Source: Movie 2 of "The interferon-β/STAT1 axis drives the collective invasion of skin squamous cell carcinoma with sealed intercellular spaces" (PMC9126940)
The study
The authors derive single-cell subclones from A431, a human skin squamous cell carcinoma line, and study how clusters of these cells behave in three-dimensional collagen gel. Two subclones, A431-6 and A431-7, were picked because they differ in invasiveness when each is grown alone.

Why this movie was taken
It is part of the co-culture experiments in which the two subclones are in direct contact. Cells of both were combined into mixed spheroids by the hanging drop method, embedded in collagen gel and filmed by time-lapse. Left panel: fluorescence, with nuclei of A431-6 cells in magenta (scarlet-histone H2B) and nuclei of A431-7 cells in green (emerald-histone H2B); overlap of the two appears white. Right panel: the same field in transmitted light (apparently phase contrast; not labelled). Part of another cell cluster is visible at the left edge. Scale bar 100 µm. The frame interval and total duration are not given in the text available, and no clock is printed.

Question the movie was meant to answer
When the two subclones share one spheroid, how does the spheroid's shape change over time, and where are the cells of each colour as it does?

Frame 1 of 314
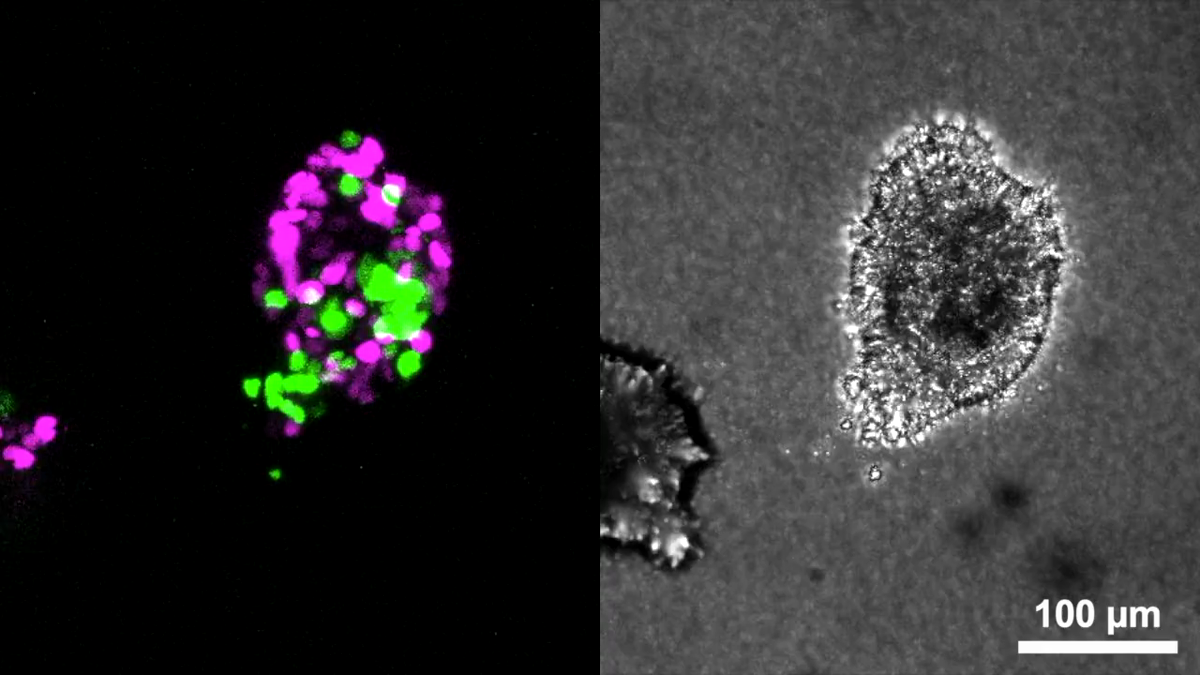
The system is a mixed tumour spheroid: two sister subclones of one squamous carcinoma line, held together by cell-cell contacts and surrounded by fibrillar collagen. A431 cells are epithelial and usually keep their cadherin junctions, so they tend to invade as cohesive groups. To do so, cells at the border must grip collagen through integrins, pull on it with actomyosin, and often cut it with proteases, while the cells behind stay attached. The subclones differ in invasiveness when alone; the experiment asks what happens to the shape of a shared cluster, and which subclone occupies any protrusion. Histone H2B labels only nuclei, so it reports position and identity, while transmitted light shows the cell borders.

At the start the spheroid is compact, roughly 200 µm long, with no multicellular strand reaching into the gel. Its short, spiky fringe probably reflects border cells already probing the collagen. The subclones are intermingled but patchy: A431-6 nuclei line much of the rim, whereas A431-7 nuclei gather in an off-centre inner clump and at the tapered end. That patchiness could come from imperfect mixing or early sorting; one frame cannot tell. A small A431-7 nuclear signal just beyond this end could be a detached cell or a dying fragment.

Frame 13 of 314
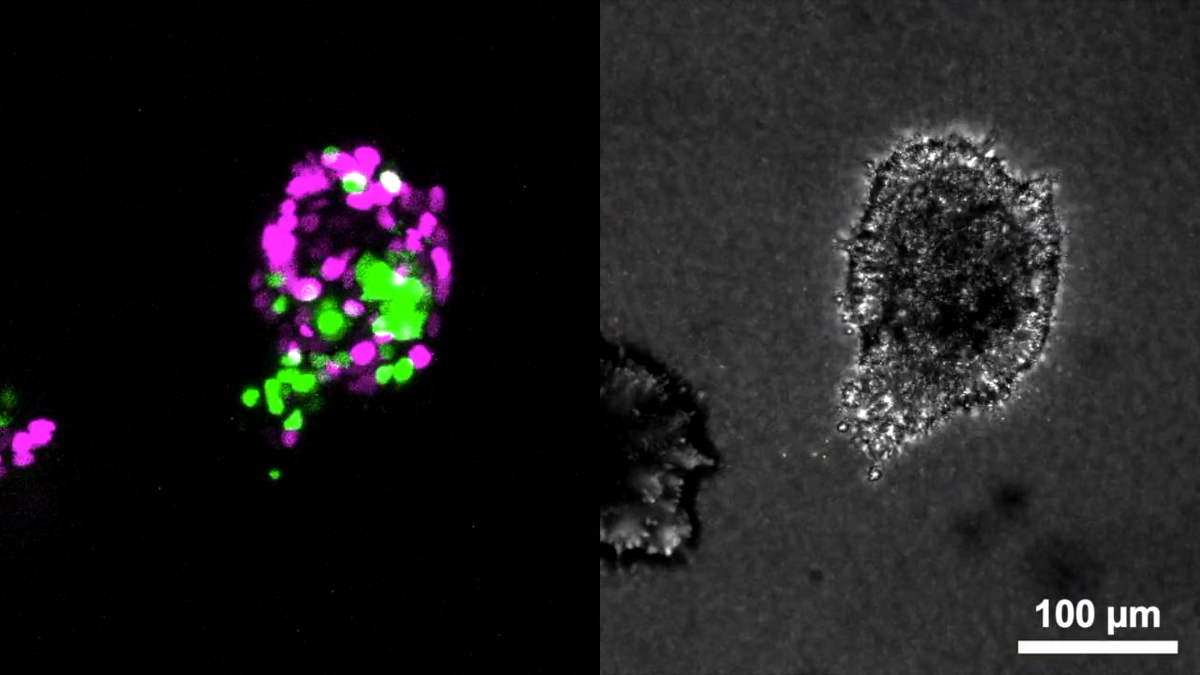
The spheroid is starting to extend a short protrusion at its tapered end, while the bulk stays compact. Border cells there send thin processes to the small A431-7 body outside, and these thicken into a narrow bridge as the margin behind advances roughly 10 µm. That body hardly moves, so the cluster reaches out to it without yet taking it in. This fits cells gripping collagen and pulling themselves forward, though neither adhesion nor force is visible here.

A431-7 nuclei fill most of this end, but a faint A431-6 nucleus lies ahead of them and shifts outward too, so both subclones occupy the young protrusion. Which one leads cannot be settled from nuclei alone. The opposite pole draws in slightly, perhaps because actomyosin tension rounds it up.

On one flank an A431-7 nucleus splits into two parallel bars that then move apart, most likely a mitosis. On the opposite flank a second A431-7 nucleus elongates and also becomes two, probably another. The inner A431-7 clump and A431-6-rich rim persist, giving no sign of rapid sorting.

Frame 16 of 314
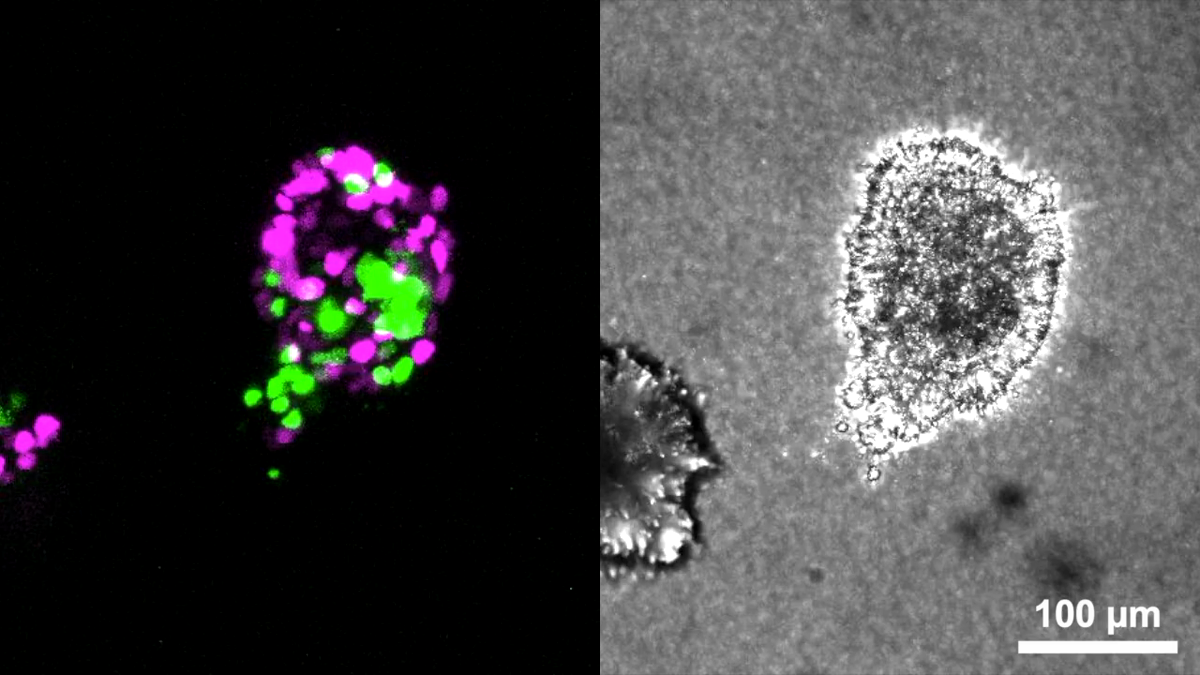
The young protrusion pauses rather than lengthening. The small A431-7 body still sits just outside, joined to the cluster by only a narrow bridge, and the margin behind it looks blunter, with rounded cell outlines. The leading A431-6 nucleus has not advanced either. Stop-and-go extension is common when border cells must grip collagen and remodel it before the cells behind can follow; that may apply here, but a single time step is too short to call it a stall.

Inside the protrusion, A431-7 nuclei shift relative to one another while staying grouped, which suggests local cell rearrangement within a cohesive end. Elsewhere, the A431-6-rich rim and inner A431-7 clump persist. Fine processes or pulled collagen fibres radiate from the flank, though the brighter transmitted light makes them, and the rim, look more prominent.

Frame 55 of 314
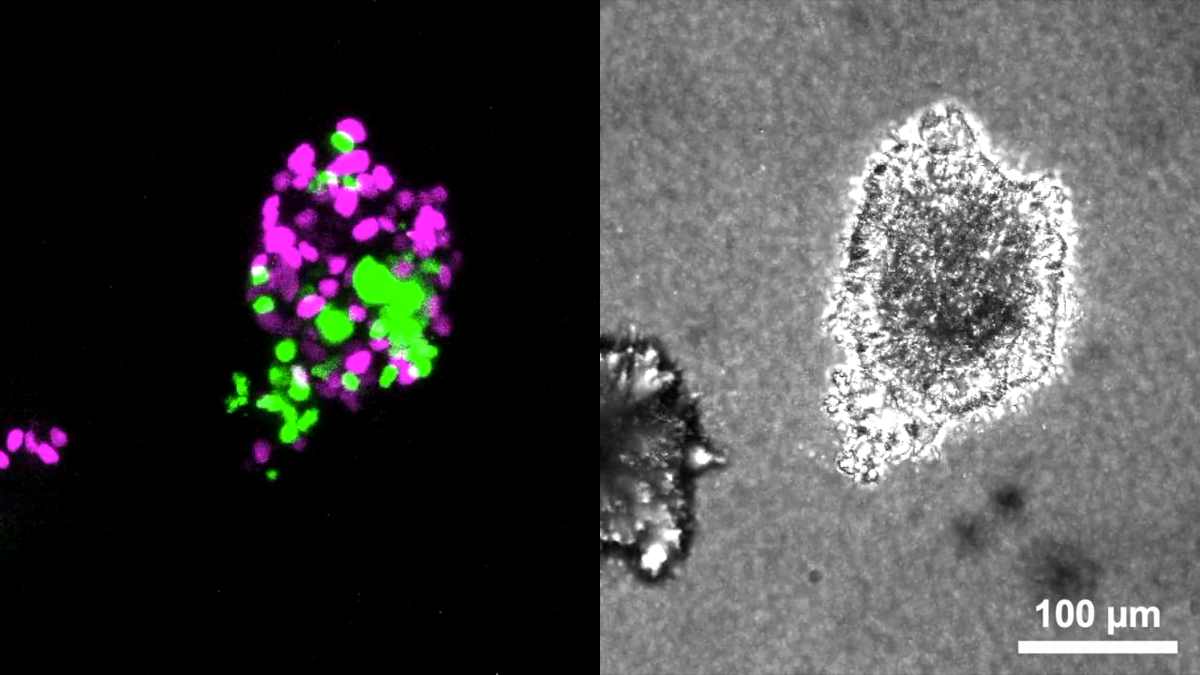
The spheroid now pushes outward at both poles, turning from a tapered oval into an angular body. The rounded pole advances 15-20 µm early in the interval, first as a spiky front and then as a blunt, cohesive bud that holds its position. An A431-6 nucleus reaches the bud's tip with an A431-7 nucleus beside or just behind it, and more A431-6 nuclei follow; this bud is mixed, though mostly A431-6. A thin process about 30 µm long also shoots from the flank and is gone soon after, probably exploratory.

The collagen texture creeps inward around the spheroid, shortening by just under 1% along its long axis. That fits cells pulling on the gel, as other spheroids do in collagen (PMC7192581), though passive gel shrinkage is not excluded.

At the tapered end, cells broaden the narrow bridge around the still stationary A431-7 body. A431-7 nuclei spread within this end, while a dim A431-6 nucleus moves about 15 µm outward ahead of most of them. Several A431-7 nuclei turn irregular, and the outermost on the flank looks broken up. Squeezing through dense collagen could deform nuclei, but fragmentation also fits cell death.

The inner A431-7 clump keeps its place within the spheroid, so the rearrangement is mainly peripheral.

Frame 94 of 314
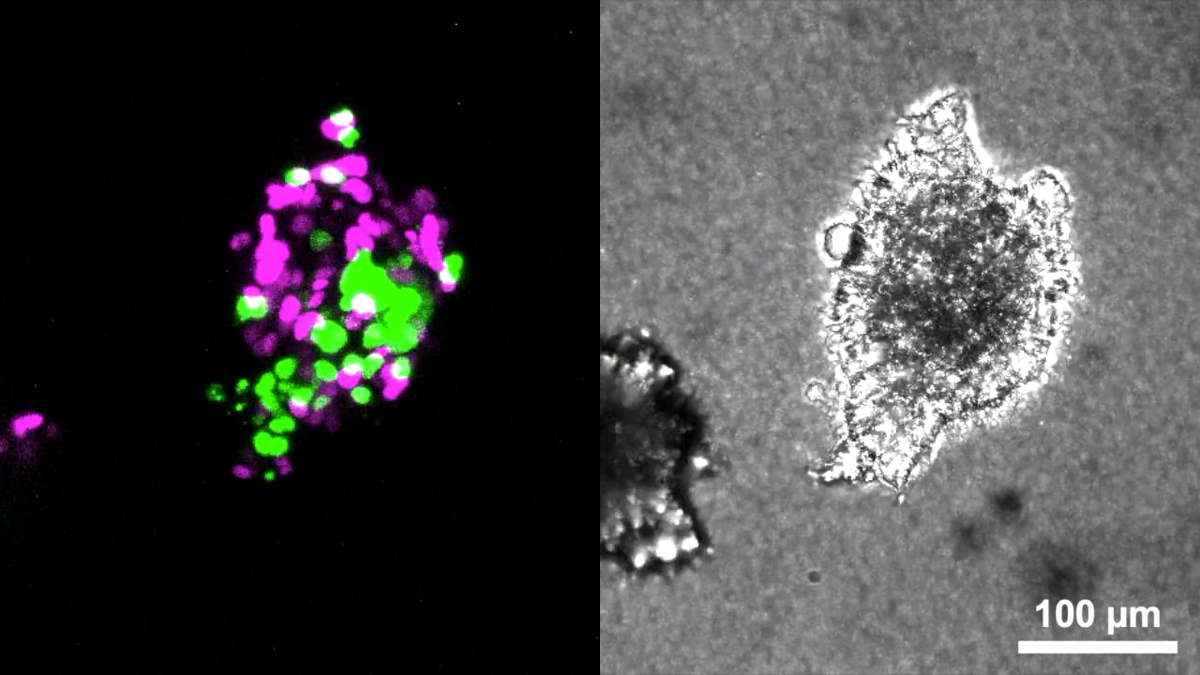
The border cells are probing the collagen in cycles, and little of this probing becomes lasting advance. The bud at the formerly rounded pole sends out a thin spike roughly 20 µm long, withdraws it, then refills as a broader wedge only about 10 µm beyond its earlier margin. A smaller flank spike also comes and goes. Probably these are actin-rich processes that retract when adhesion or cell material cannot follow.

In the bud, A431-6 and A431-7 nuclei stay together, swapping or overlapping positions, so neither is a fixed leader. Late on, the A431-7 nucleus at the very tip becomes a bar and then two separated nuclei, probably a division at the invading front. At the tapered end two A431-6 nuclei now flank the front, with A431-7 nuclei just behind; the tiny A431-7 body still has not moved.

The outermost flank A431-7 nucleus has become small round fragments beside a rounded body, favouring death over squeezing. Rounded, cell-sized bulges appear on the shoulder beside the bud and farther along the flank; the flank one coincides with an A431-6 nucleus. Mitotic rounding, blebbing or extrusion could explain them.

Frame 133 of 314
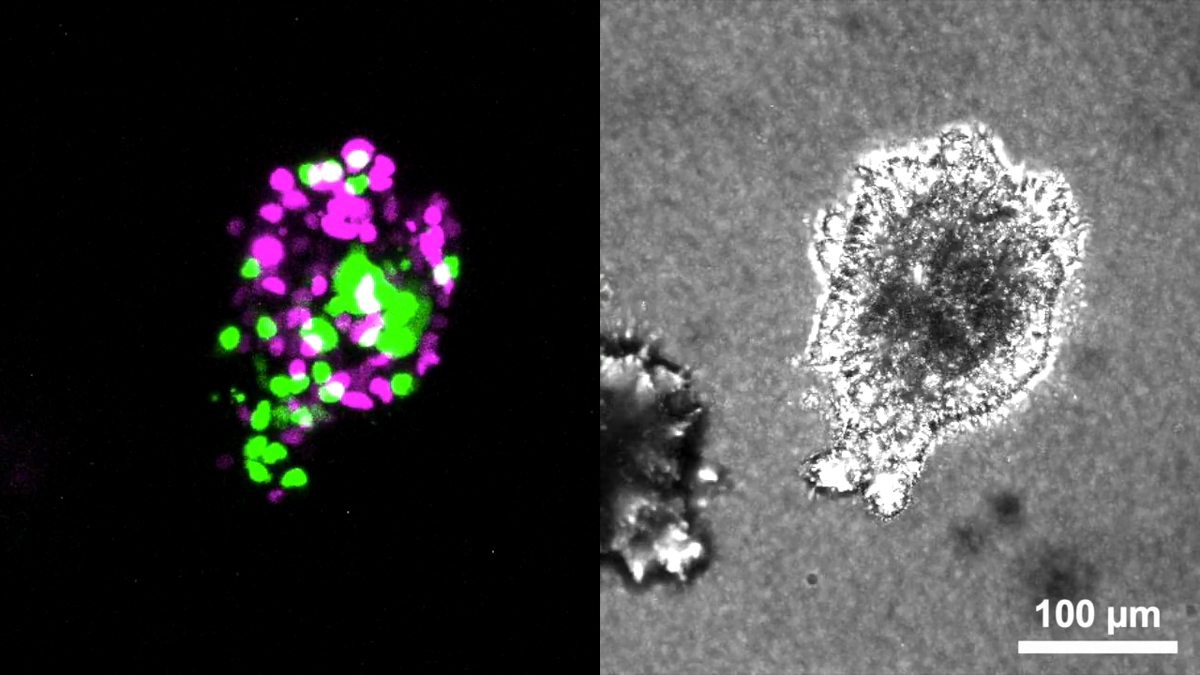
The spheroid is now pulling back at the bud while the tapered end gains ground. The bud's margin withdraws about 20 µm in steps, and its nuclei come back with it, so this is cohesive retraction of cells rather than loss of a thin process. Either adhesion to collagen weakened or actomyosin tension overcame it. The paired A431-7 nuclei briefly lead the bud, then an A431-6 nucleus takes the tip.

At the tapered end, cells bulge out as two rounded lobes. Several A431-7 nuclei move 15-20 µm outward, yet dim A431-6 nuclei remain at or ahead of the front, so both subclones still share it. The tiny A431-7 body can no longer be resolved separately there.

On the flank, two A431-7 nuclei that had closed up until they overlapped, probably the daughters of the early division there, separate along the rim by nearly 50 µm. This is migration within the rim rather than a new division. Nearby, the round bulge shrinks, reappears and flattens, favouring blebbing over extrusion.

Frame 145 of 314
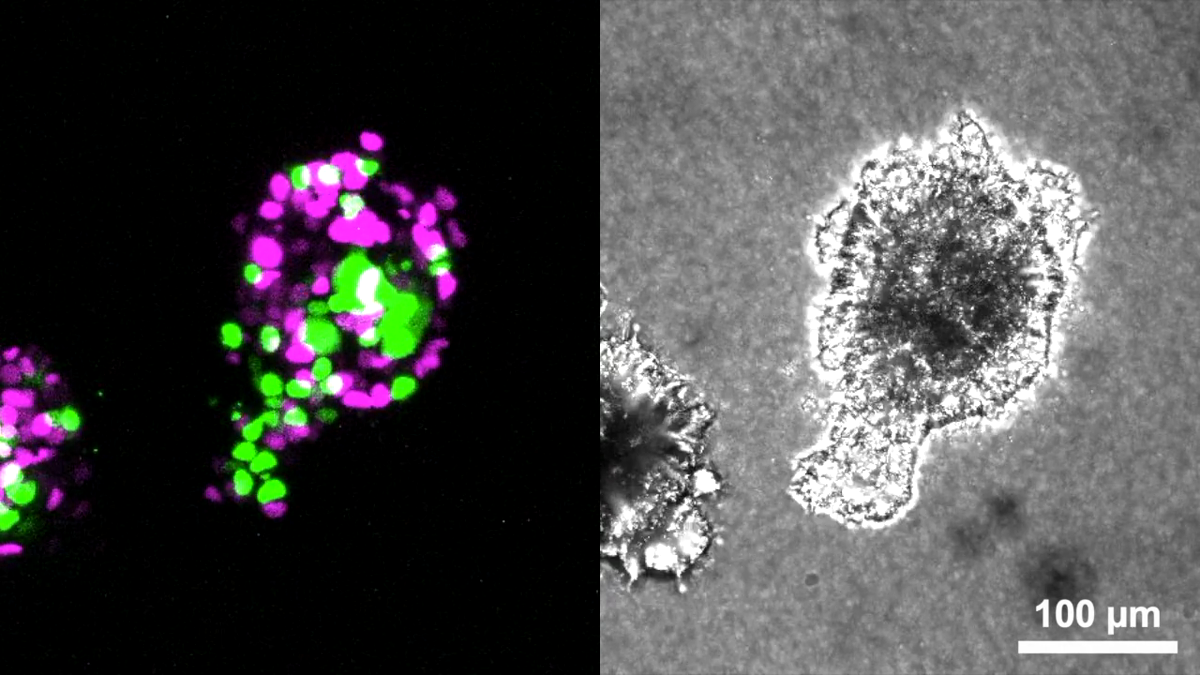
The tapered end is consolidating into one cohesive finger, joined to the spheroid by a distinct neck. Its two rounded lobes fuse as cell material fills the cleft between them, suggesting that cell-cell junctions bring neighbouring cells into a shared front. The front itself gains only about 5-10 µm, so this is mainly reorganisation rather than rapid invasion.

A431-7 nuclei pack the finger, while A431-6 nuclei hold both outer corners ahead of them and move outward with it. That strengthens the case for an A431-7-rich strand with A431-6 cells at its front, though nuclei cannot show which cells pull.

The bud's retraction has reversed: its margin sharpens and regains about 10 µm, with an A431-6 nucleus moving into the tip and an A431-7 nucleus behind. The inner A431-7 clump stays put.

The neighbouring cluster's nuclei appear abruptly along with a focus change, so they reflect imaging, not arriving cells; it too is mixed.

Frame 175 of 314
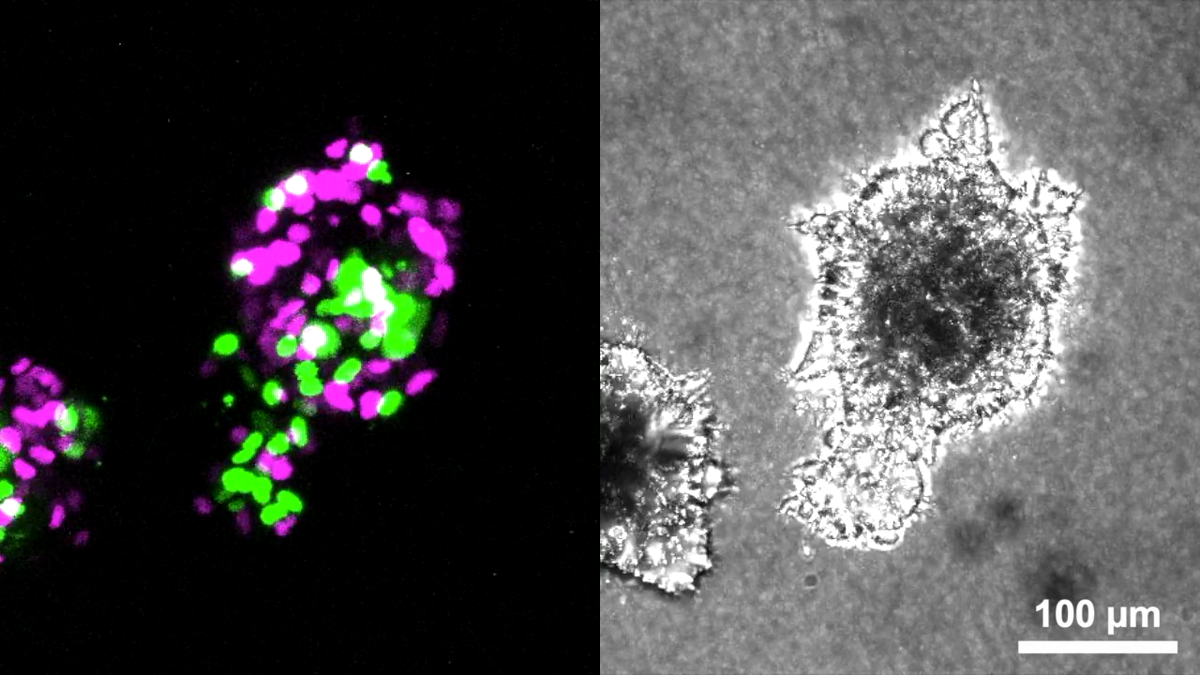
The spheroid is invading again from both poles, and the finger at the tapered end is lengthening as one cohesive unit. Its front advances about 15 µm and its head widens while the neck stays connected. A431-7 nuclei along the neck stretch and line up with the finger, then crowd into its head, and bright A431-6 nuclei follow them in, so both subclones supply the strand.

The front is not a fixed line of A431-6 leaders: one corner A431-6 nucleus is overlapped by A431-7 nuclei mid-interval before A431-6 nuclei reappear at the edge, which tempers my earlier reading.

The bud regains roughly 18 µm and narrows to a point. Nuclei of both subclones sit inside it, with a dim A431-6 nucleus nearest the tip, so this is more than a bare process.

Two new flank projections also form. The one near the neck has an A431-7 nucleus at its base and a dim A431-6 nucleus ahead; the other shows no nucleus and is probably exploratory. The inner A431-7 clump stays put.

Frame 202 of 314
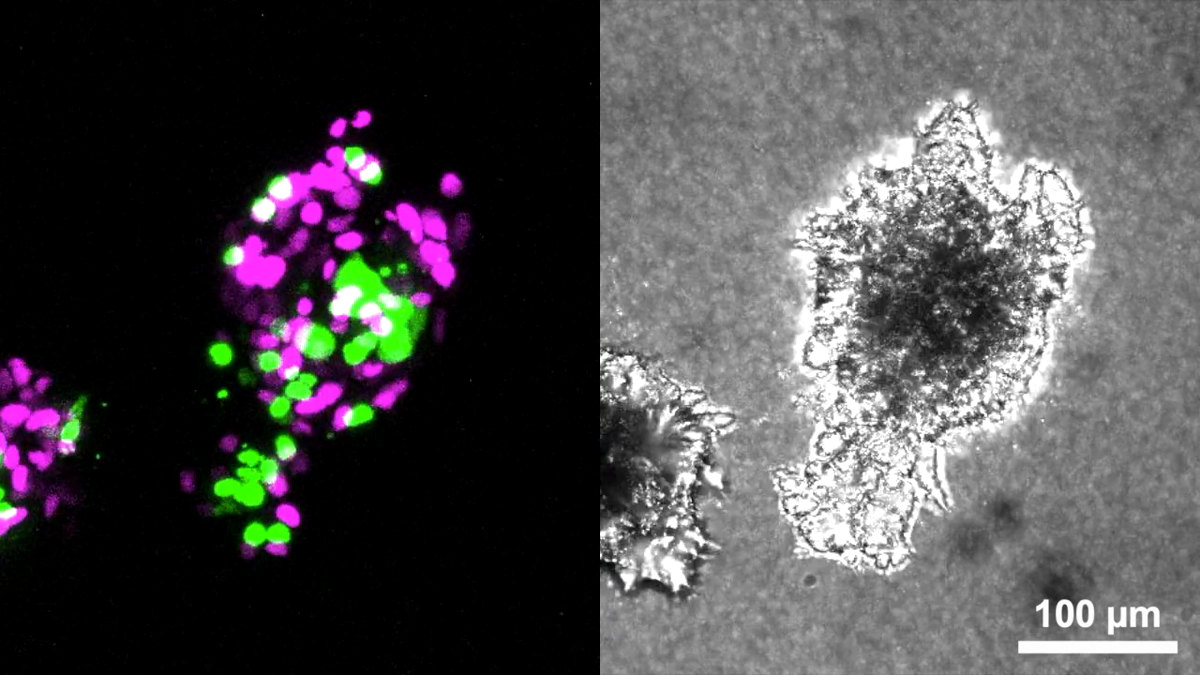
The spheroid is invading at a third site while the finger lengthens. Beside the bud, cells push a spiky shoulder out into a broad lobe. All clearly visible nuclei there are A431-6, and one moves to its outer end, so this is cells entering rather than a bare process.

In the finger, the front gains about 15 µm. The foremost A431-7 nuclei separate from the group behind, and an A431-6 nucleus travels roughly 30 µm along the finger's side to settle just behind them, with another A431-6 nucleus at the very front. Cells therefore exchange neighbours inside the strand, probably by remodelling junctions while staying attached. Nuclei thin out at the neck, but it remains continuous.

The bud's pointed tip withdraws 5-10 µm and blunts. Within it an A431-6 nucleus shortens and then splits into two small parallel bars, most likely a mitosis, and the two daughter nuclei move up to the tip, leaving the A431-7 nuclei behind. A dividing cell can thus supply the front without breaking the bud's cohesion. Thin processes extend from the neck without nuclei, while the opposite flank projection retracts. The inner A431-7 clump remains in place, so composition still differs by site.

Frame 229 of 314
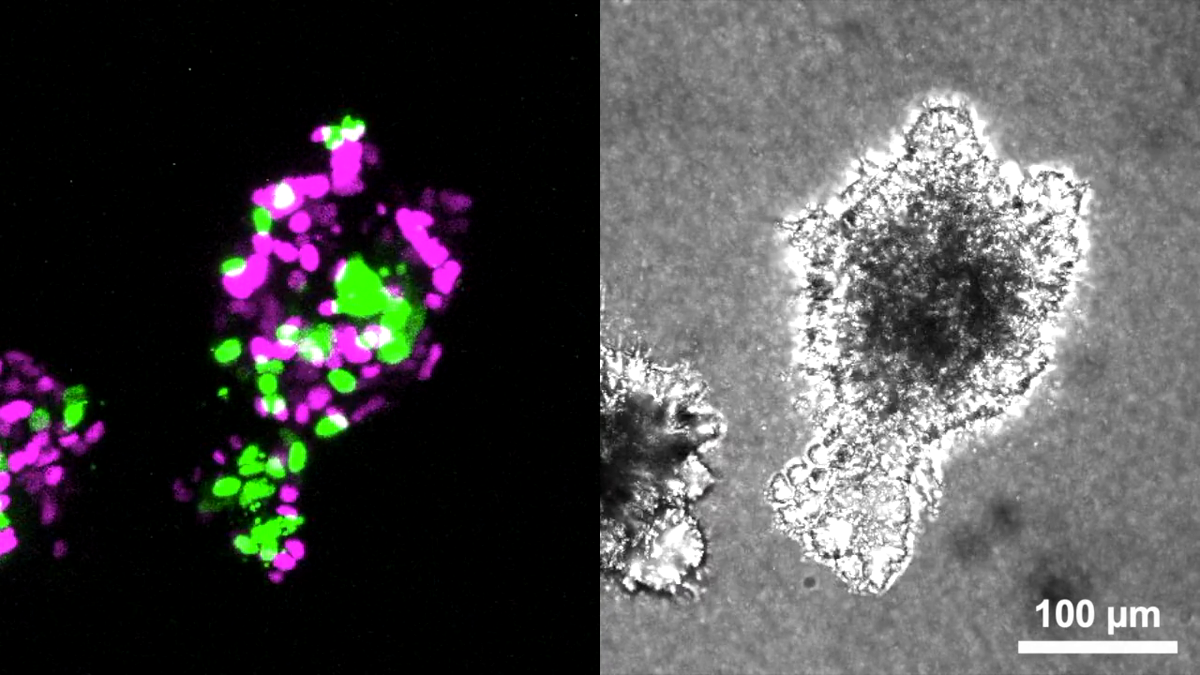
The finger is still invading as one cohesive unit, gaining 10-15 µm as its blunt head narrows to a point. The two foremost A431-7 nuclei do not break away: those behind catch up early and form a continuous column, before the group spreads out again. A431-6 nuclei stay at the extreme tip and along one side, where two of them each become a close pair late in the interval, probably two divisions. The strand therefore keeps a mixed front through neighbour exchange and probably through division in place.

An A431-7 nucleus in the neck elongates along the finger's axis, while another shifts about 20 µm along the rim toward it, so the spheroid may still be feeding the strand. The thin processes beside the neck merge into a broader margin. Small A431-7 fragments appear among the finger's nuclei, suggesting some cells are dying or have damaged nuclei.

The bud broadens with no net gain, yet A431-7 nuclei move up about 20 µm and replace A431-6 nuclei at its tip, so leadership there has switched. The third lobe holds its ground, its outer A431-6 nuclei dimmer, possibly out of focus. The inner A431-7 clump persists.

